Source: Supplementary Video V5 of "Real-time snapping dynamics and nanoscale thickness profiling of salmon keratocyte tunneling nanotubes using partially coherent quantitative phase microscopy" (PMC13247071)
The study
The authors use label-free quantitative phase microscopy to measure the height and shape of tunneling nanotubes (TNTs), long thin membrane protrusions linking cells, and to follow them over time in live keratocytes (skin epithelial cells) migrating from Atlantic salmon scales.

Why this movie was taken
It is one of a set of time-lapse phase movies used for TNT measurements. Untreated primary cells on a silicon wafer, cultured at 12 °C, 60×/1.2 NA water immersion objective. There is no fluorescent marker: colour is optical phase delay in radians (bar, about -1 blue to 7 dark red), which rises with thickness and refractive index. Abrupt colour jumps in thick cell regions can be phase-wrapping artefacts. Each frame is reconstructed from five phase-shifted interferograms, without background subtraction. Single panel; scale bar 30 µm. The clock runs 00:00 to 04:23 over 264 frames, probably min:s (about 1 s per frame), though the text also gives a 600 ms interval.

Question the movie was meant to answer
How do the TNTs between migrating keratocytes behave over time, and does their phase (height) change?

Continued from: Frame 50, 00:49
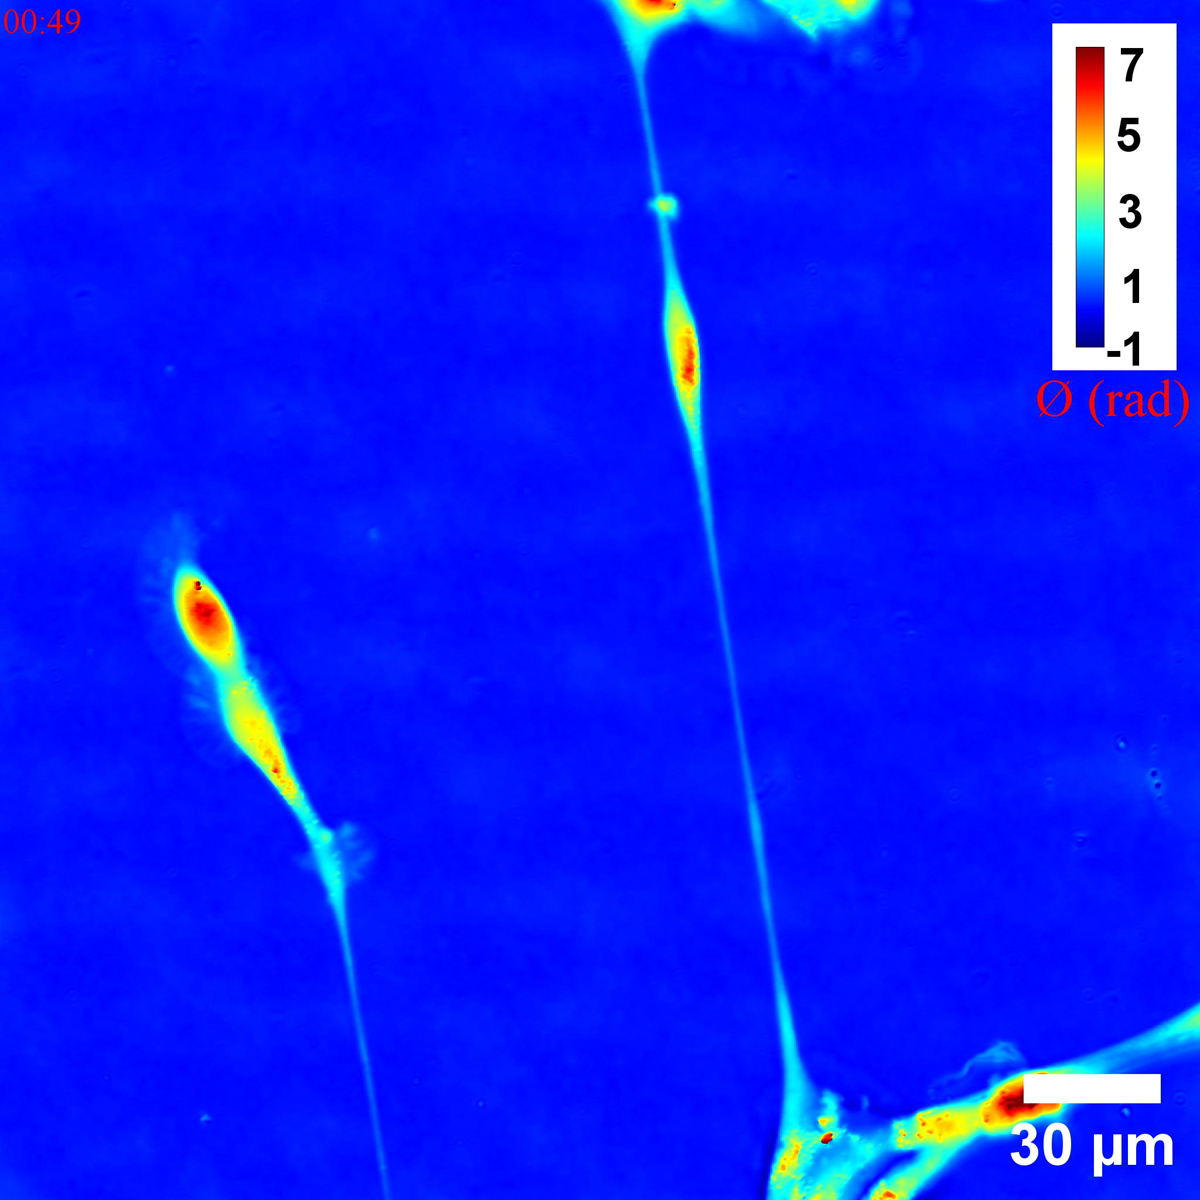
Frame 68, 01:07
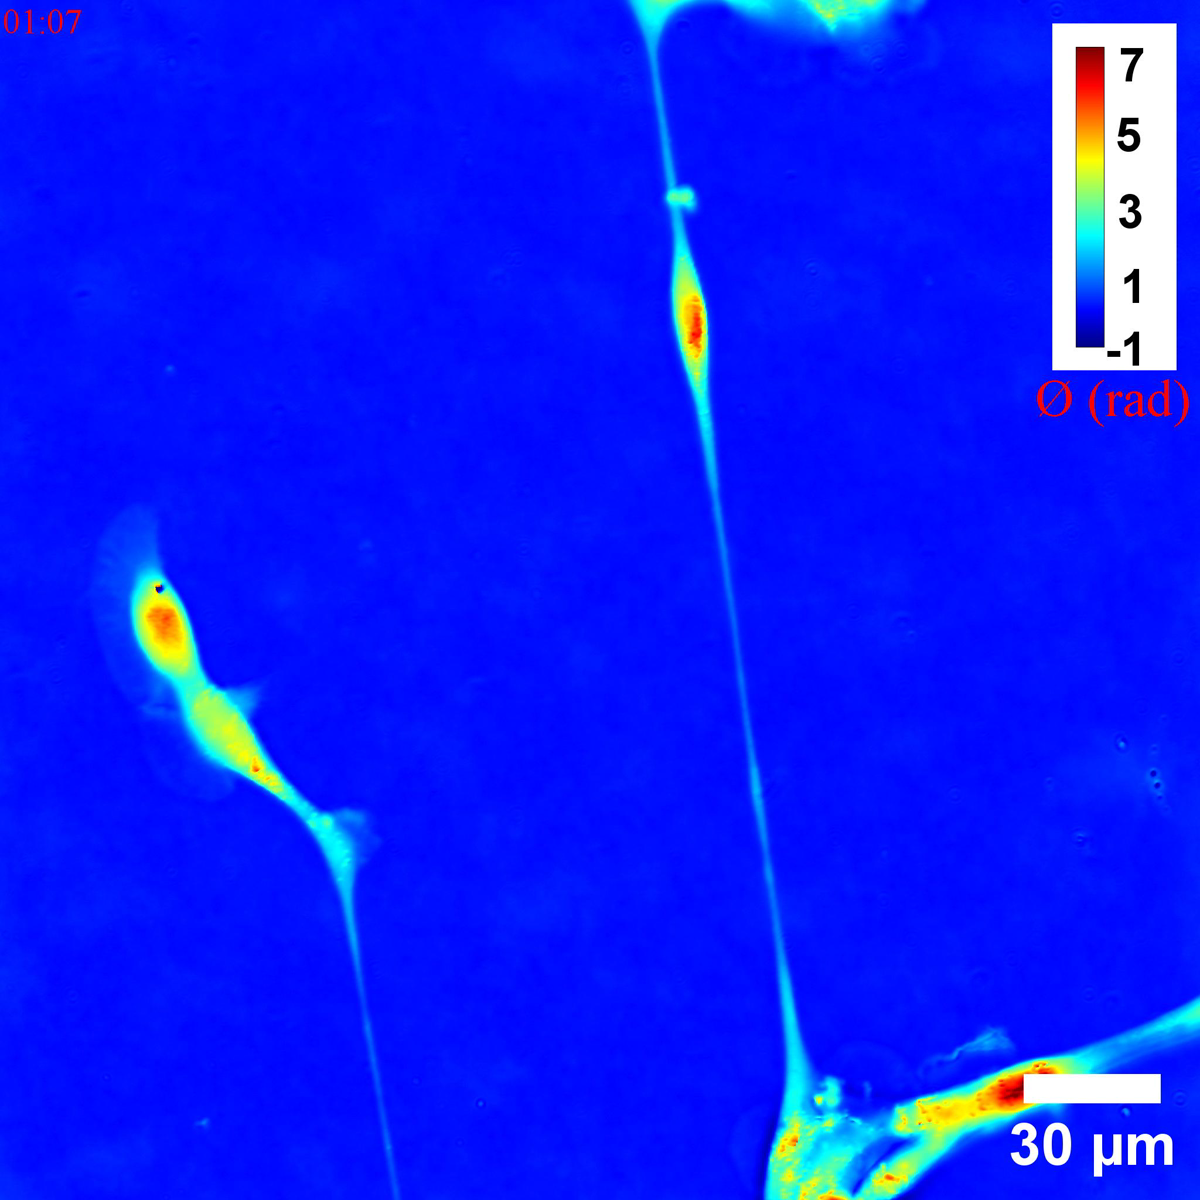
The neighbour's front cell recovers from its collapse by spreading again. Its lamellipodium regrows from a faint fringe into a broad fan around the outer flank, and its core moves about 10 µm that way while falling gradually from about 6.5 to 5-5.5 rad. The spindle's phase holds meanwhile, so real flattening is likely: new actin protrusion and adhesion probably draw the compacted body out again. The rear body loses phase too, and its waist ruffles reorganize, leaving one prominent on the inner side. The tail still holds, so the two bodies bend away from its line.

On the bridge, the spindle gains another 7-8 µm toward the cluster and narrows its distance to the nodule by about 6 µm. The swelling travels about 9 µm with it, so spindle, thread and swelling move as one piece. The cluster end shifts sideways, carrying the nodule with it, so the taut bridge pivots about the far foot. Between spindle and swelling the thread keeps its phase near 0.6 rad above background; beyond the swelling it continues to thin slightly as that part lengthens.

At that foot, the separated process shifts about 4 µm toward the bridge, and thin lamellipodium spreads faintly along the outer margin.

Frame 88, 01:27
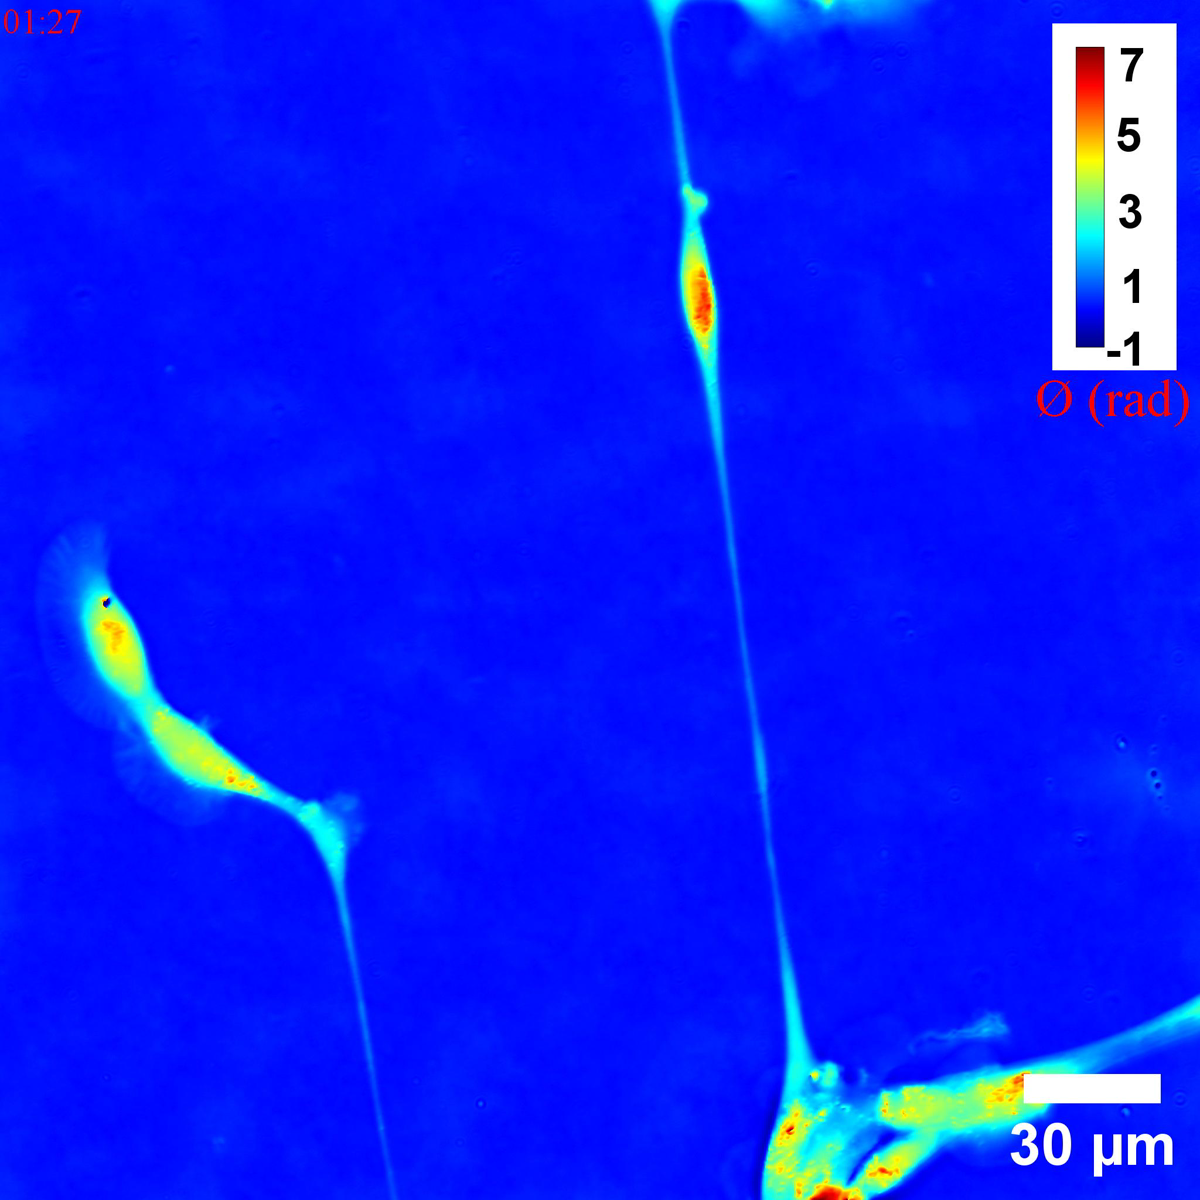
The neighbour is now being drawn forward from both of its bodies, which strengthens the case for two keratocytes in tandem. The front fan keeps advancing and its core travels about 10 µm outward, while the core's phase eases from 5-6 toward 5 rad, as expected if renewed adhesion continues to spread the cell. The rear body moves 6-7 µm the same way and broadens a thin lamellipodium of its own along its outer flank, as the inner waist ruffle shrinks. The tail junction barely moves, so the pair bends more sharply and probably loads tension into that anchor.

On the bridge, the spindle gains another 6-7 µm and its taper now reaches the nodule, which moves only sideways with the cluster end. Its core phase holds, with no sign of its contents emptying into the bridge.

At the far foot, the thick process advances about 4 µm, widens and falls from about 5 to 3-4 rad, so it is probably flattening. Denser cell body enters below the cone.

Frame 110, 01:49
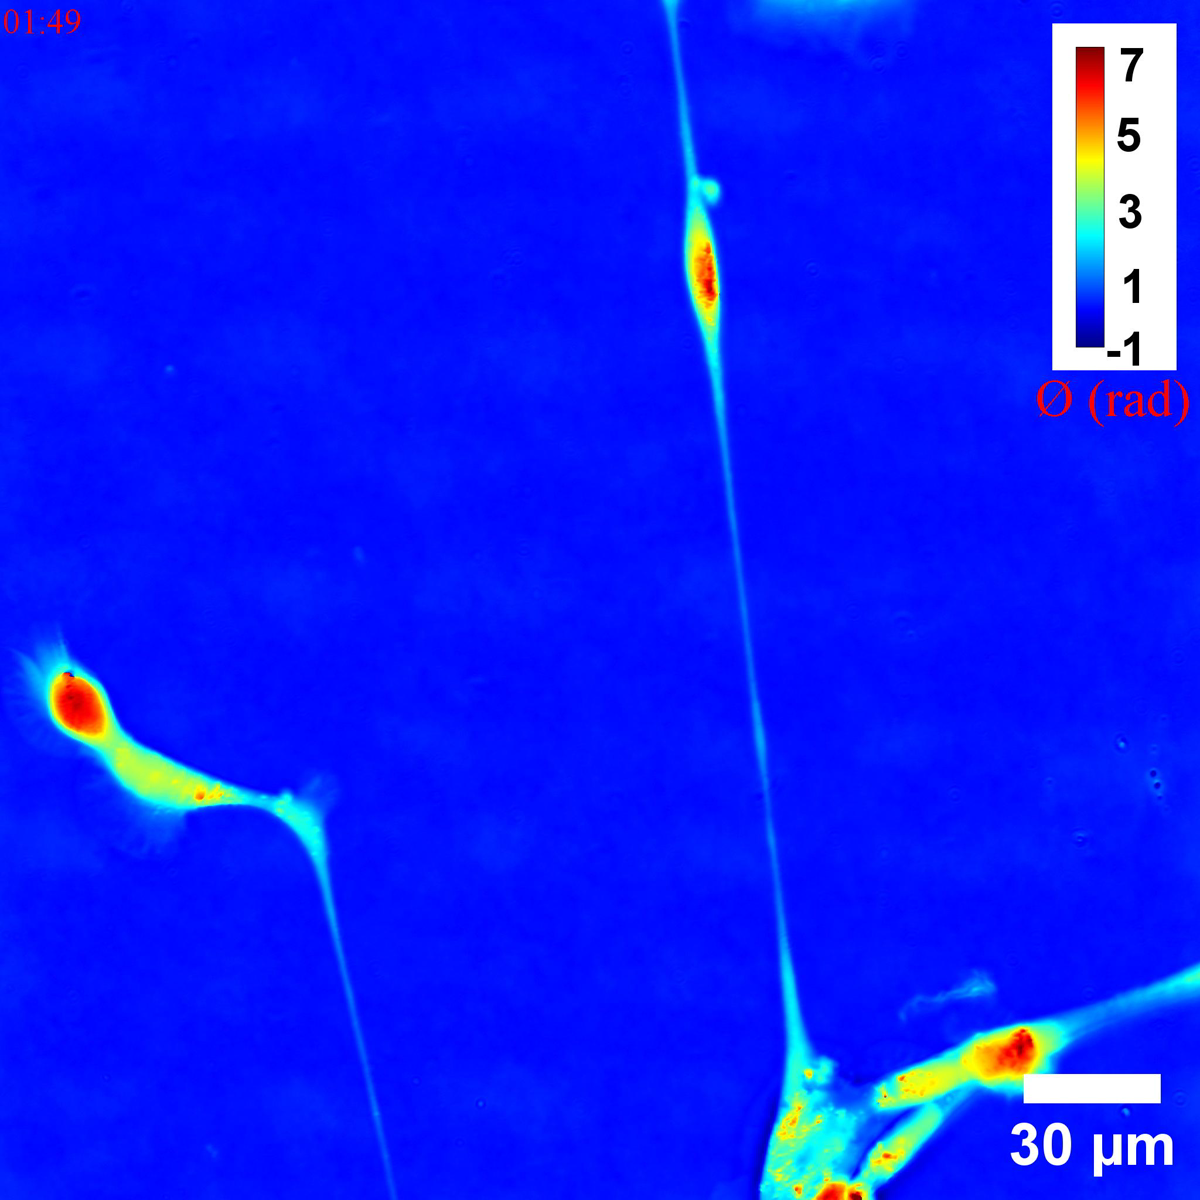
The neighbour's front cell loses its grip a second time, about a minute after its first collapse, which suggests repeated spreading and adhesion failure. It first advances about 10 µm with its fan intact. Then, within about 4 s, the core recoils roughly 11 µm and rises from 5 to 6.5-7 rad, while the fan shrinks to a ragged fringe. The rear body keeps its phase and lamellipodium, so the contraction is confined to the front cell, further supporting two cells in tandem. The tail still holds.

Within the same few seconds, the thick cell beside the far foot narrows, straightens and concentrates its core to about 7 rad, while its link to the cone thins. The coincidence could be chance, a shared disturbance or a connection out of view; global phase error is unlikely because the bridge barely changes.

On the bridge, the spindle gains about 6 µm and now abuts the nodule. The cone and long segment hold their phase, so these contractions send no visible material into the bridge.

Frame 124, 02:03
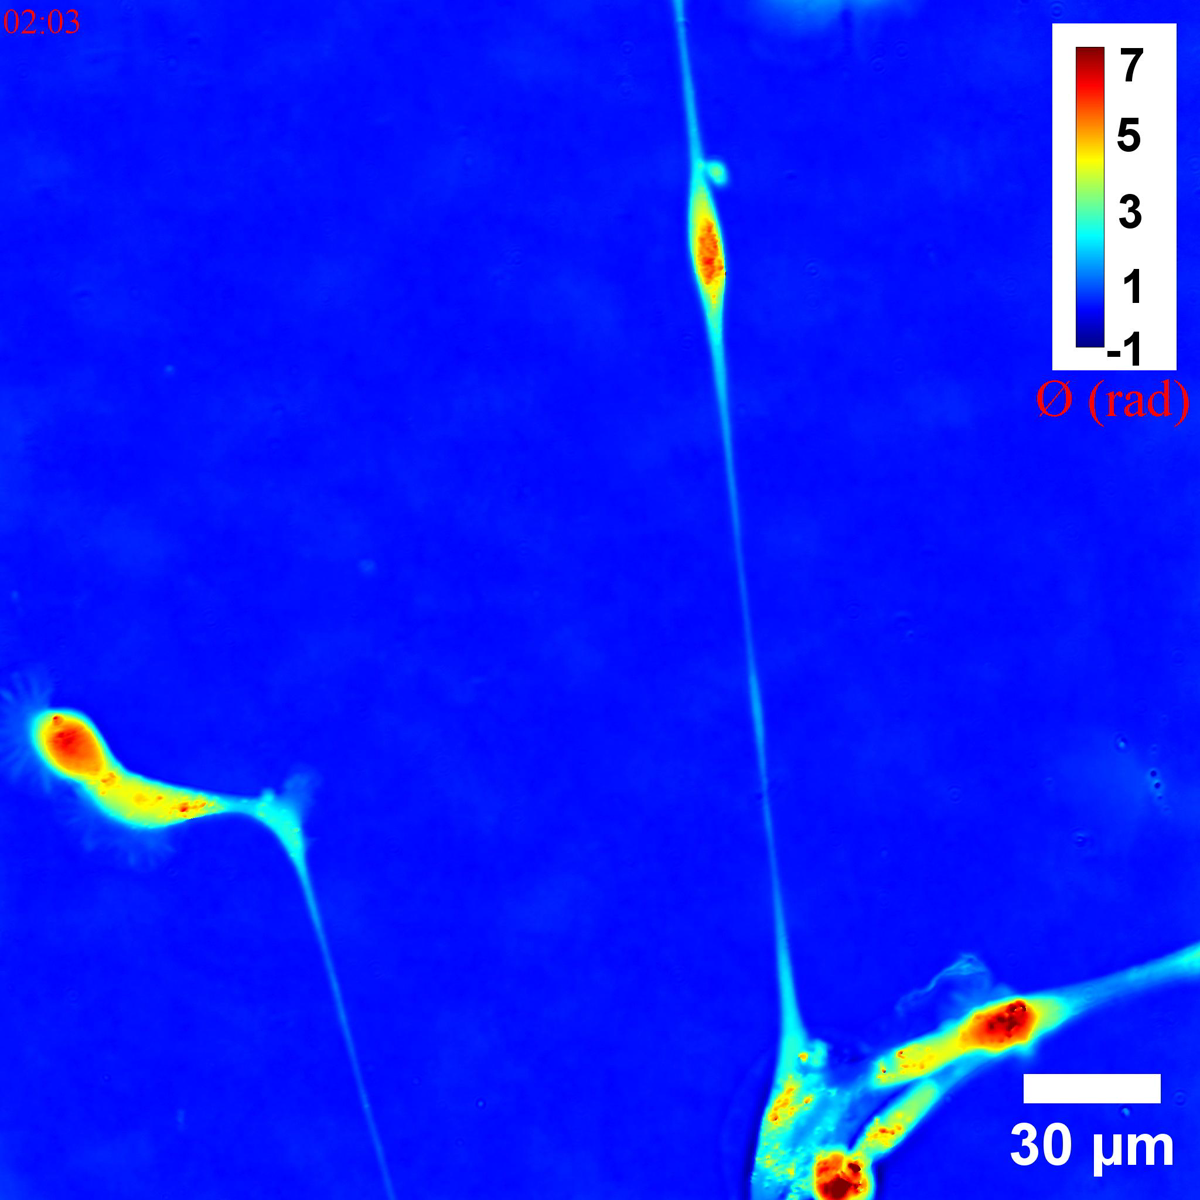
The neighbour's front cell finishes its second contraction and starts to spread again. Its core recoils another 5 µm toward the rear body in about 2 s, peaking above 7 rad. It then creeps outward 4-5 µm over the next 10 s as its phase eases to about 6 rad and a ragged lamellipodium fans around its outer flank. Fast release and slow recovery fit adhesion failure followed by new actin protrusion and attachment. The rear body rises from about 3.5-4 to 4.5 rad and bows outward, so the recoil probably shortened it too; the coupling is closer than I noted before.

On the bridge, the spindle and nodule now travel together, 4-5 µm toward the cluster, so the spindle no longer gains on it. Tension from the withdrawing cluster could carry both. The long segment keeps its phase.

At the far foot, a rounded, granular body above 7 rad enters, probably a poorly spread cell. The thick cell and process beside it advance 5-7 µm, with thin lamellipodium spreading beneath the ruffle.

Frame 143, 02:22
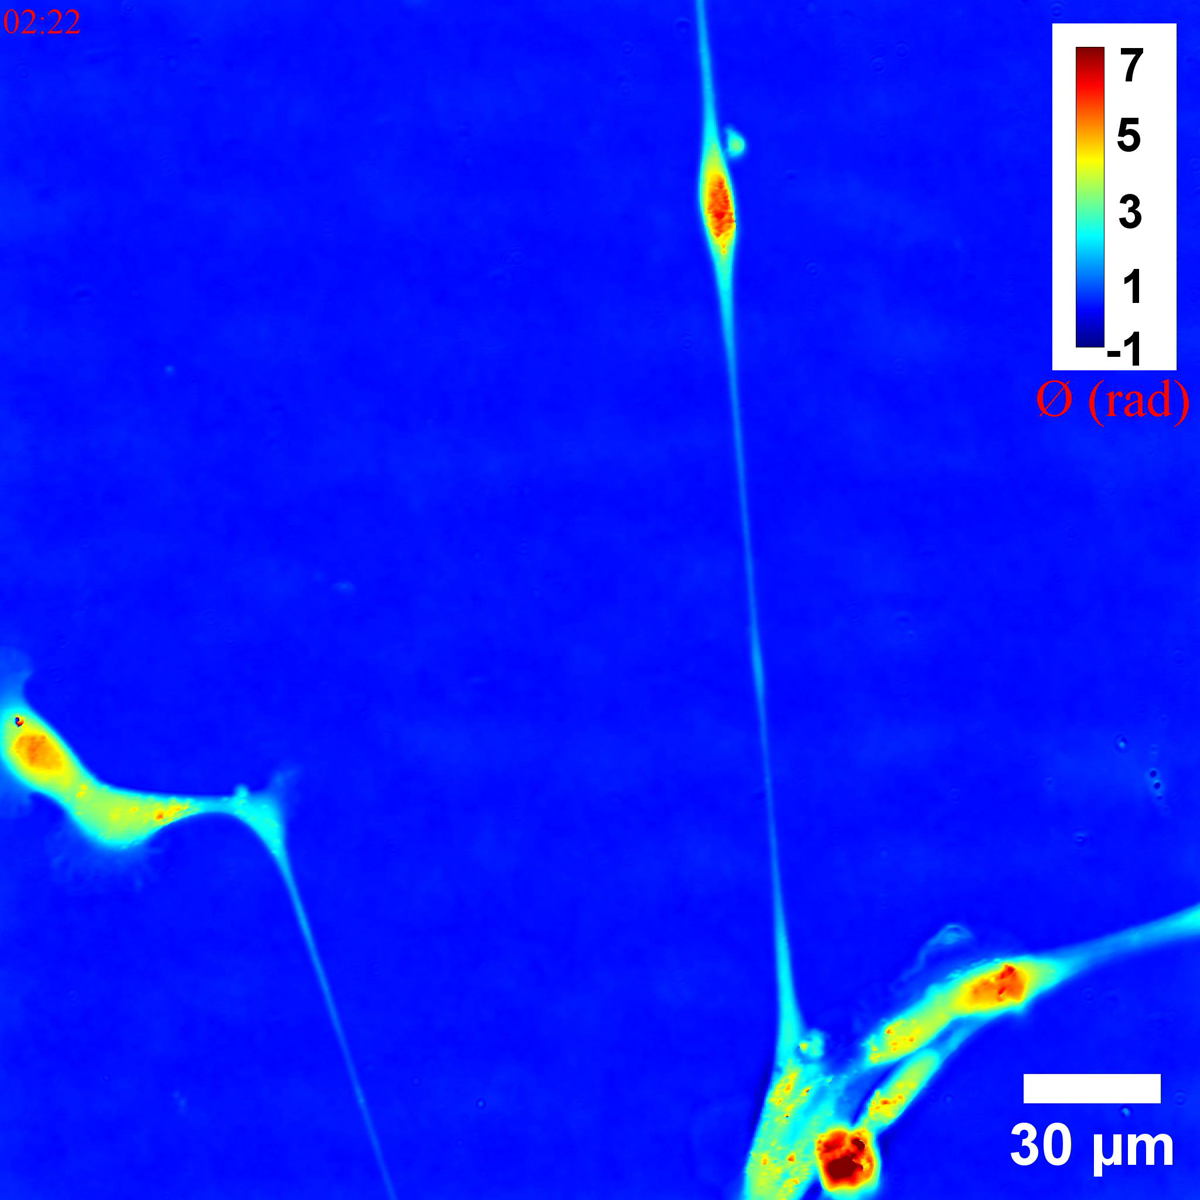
The two cells that contracted together at 01:49 now relax together, which makes chance somewhat less likely, though no link is visible. The neighbour's front core moves 7-8 µm outward as its phase eases from about 6 to 5 rad. The rear body flattens from about 4.5 to 3.5-4 rad, with thin lamellipodium along its outer flank. The thick cell beside the far foot falls gradually from 7 to about 5.5 rad while advancing 7-8 µm and closing on its ruffle. The spindle and the rounded cell keep their phase, so real spreading, with actin protrusion and renewed adhesion replacing contraction, is likelier than a global phase error.

The neighbour's tail junction, nearly fixed until now, slides about 4 µm outward, so its anchor is probably yielding to the pull.

On the bridge, the cluster end slips: between about 02:10 and 02:16 it swings 4-5 µm sideways and the spindle jumps about 6 µm toward the cluster, of some 10 µm in the whole interval. The nodule is dragged 7-8 µm, again suiting a shared pull. The swelling at first lags by a few µm and then catches up, as expected of an elastic thread. Beyond the swelling the distance to the far cone grows by 7-8 µm and the thread falls from about 0.65 to 0.5 rad above background, so lengthening now comes with clear thinning.

